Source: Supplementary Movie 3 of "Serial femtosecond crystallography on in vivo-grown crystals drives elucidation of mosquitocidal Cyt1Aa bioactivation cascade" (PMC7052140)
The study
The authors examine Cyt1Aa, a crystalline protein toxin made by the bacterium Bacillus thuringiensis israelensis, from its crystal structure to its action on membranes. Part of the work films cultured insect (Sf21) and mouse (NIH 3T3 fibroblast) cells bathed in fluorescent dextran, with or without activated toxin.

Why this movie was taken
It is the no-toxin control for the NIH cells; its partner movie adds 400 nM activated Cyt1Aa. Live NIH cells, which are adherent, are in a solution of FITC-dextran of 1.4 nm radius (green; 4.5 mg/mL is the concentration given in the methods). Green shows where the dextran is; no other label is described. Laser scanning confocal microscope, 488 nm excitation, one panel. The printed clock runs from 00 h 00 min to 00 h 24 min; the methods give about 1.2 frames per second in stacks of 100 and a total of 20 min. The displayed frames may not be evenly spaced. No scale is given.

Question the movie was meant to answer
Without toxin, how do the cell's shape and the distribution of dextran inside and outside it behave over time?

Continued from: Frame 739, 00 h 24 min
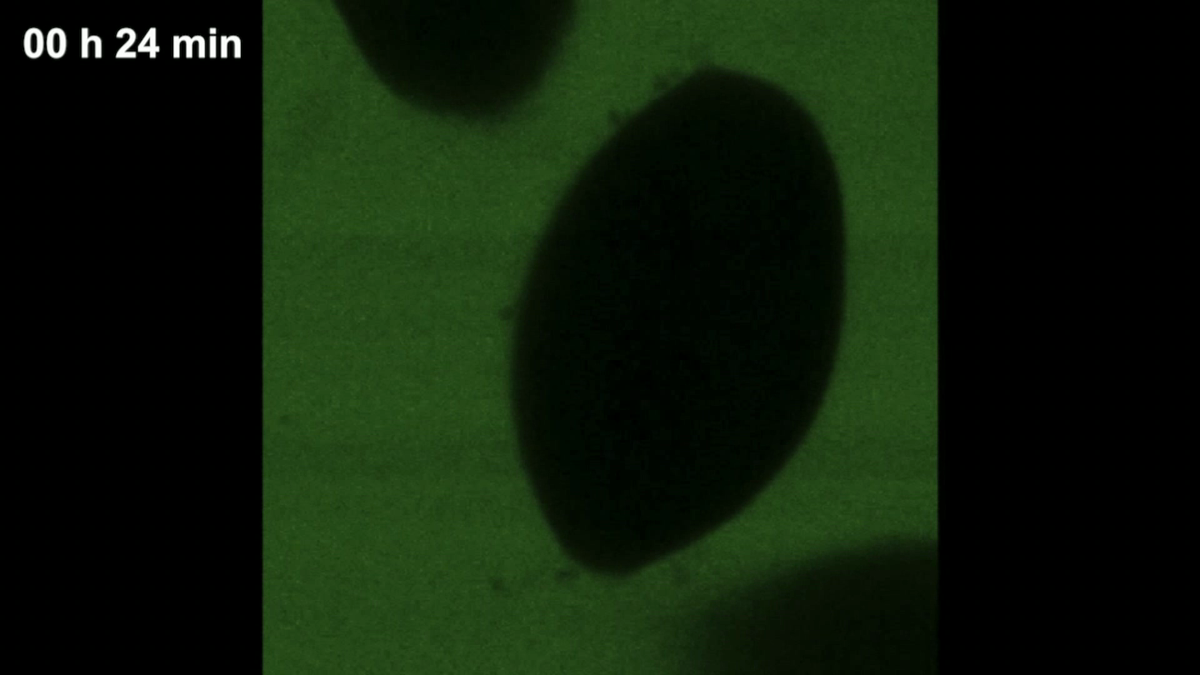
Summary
The fibroblast's plasma membrane excluded FITC-dextran throughout: cytosol and nucleus stayed nearly black beside evenly fluorescent medium from 0 to 24 minutes. A lipid bilayer is known to block such a polymer, so lasting exclusion indicates no large or numerous openings.

Behind that barrier the cell reshaped. By 6 to 9 minutes it had narrowed slightly at its poles, and the process at one end had thinned to a strand with small knobs, probably retraction fibres held by residual adhesions as actomyosin pulled the edge inward. Its mid-body kept a constant width until about 9 minutes, then broadened steadily to the end. By 24 minutes its optical section was about a third wider than at the start, its net length had changed little, and its ends had become rounder. Sudden steps just before 10 and near 14 and 19 minutes fall at joins between image stacks, involve the neighbours too, and are probably refocusing. The gradual widening between them is probably largely real, since it continued from 19 to 22 minutes while a knob stayed equally sharp. The knobs stayed nearly in place, suggesting some anchorage persisted. Both neighbours enlarged over the second half, so mild swelling or cortical rounding remain possible, perhaps together. No large blebs formed.

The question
Without toxin, dextran stays outside and evenly distributed, and the cell interior remains dark. The movie answers this clearly for one fully visible cell, within the sensitivity of the display; a very slow leak or faint endocytic uptake could be missed.

The shape answer is partial. The cell is not static: it retracts slightly at first, then widens and rounds from about 9 minutes without large blebs. One optical section cannot separate volume gain from rounding. In the toxin-treated partner movie, the central cell also widens, by about a fifth, before dextran enters; entry begins near 9 to 10 minutes and nearly matches the medium by about 16, while a neighbour fills earlier. Dextran entry is therefore a more specific sign of Cyt1Aa damage than modest widening.

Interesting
1. The fibroblast's section widens by about a third with little net shortening, and its neighbours enlarge too. In the paper's toxin-free Sf21 movie a fully visible cell also widens, by nearly 30 percent in 19 minutes, while excluding dextran. Shared enlargement across two cell types could mean water uptake through a dextran-tight membrane, perhaps from cooling, light or medium osmolarity. I am confident of the widening, not its cause. Z-stacks with a volume dye, focus lock, controlled temperature and osmolarity, and reduced illumination would test it.

2. Early retraction gives way to broadening after about 9 minutes. Cortical tension may first pull in the edges, then round a weakly adherent cell; in HeLa cells, partial loss of adhesion triggers actomyosin-driven rounding that leaves retraction fibres (PMC10165398). My confidence is moderate for the sequence and low for the mechanism. Labelled actin and paxillin, with myosin inhibition, would test it.

3. Knobs beside the narrower pole stay nearly fixed while the edge moves, but the spots beside the opposite pole and long flank shift outward with the membrane. The first could be retraction-fibre tips or adhesion remnants, the second surface projections, tiny blebs or attached vesicles. I am fairly sure they behave differently, unsure what they are. A membrane dye with integrin labelling and substrate-level imaging would tell.

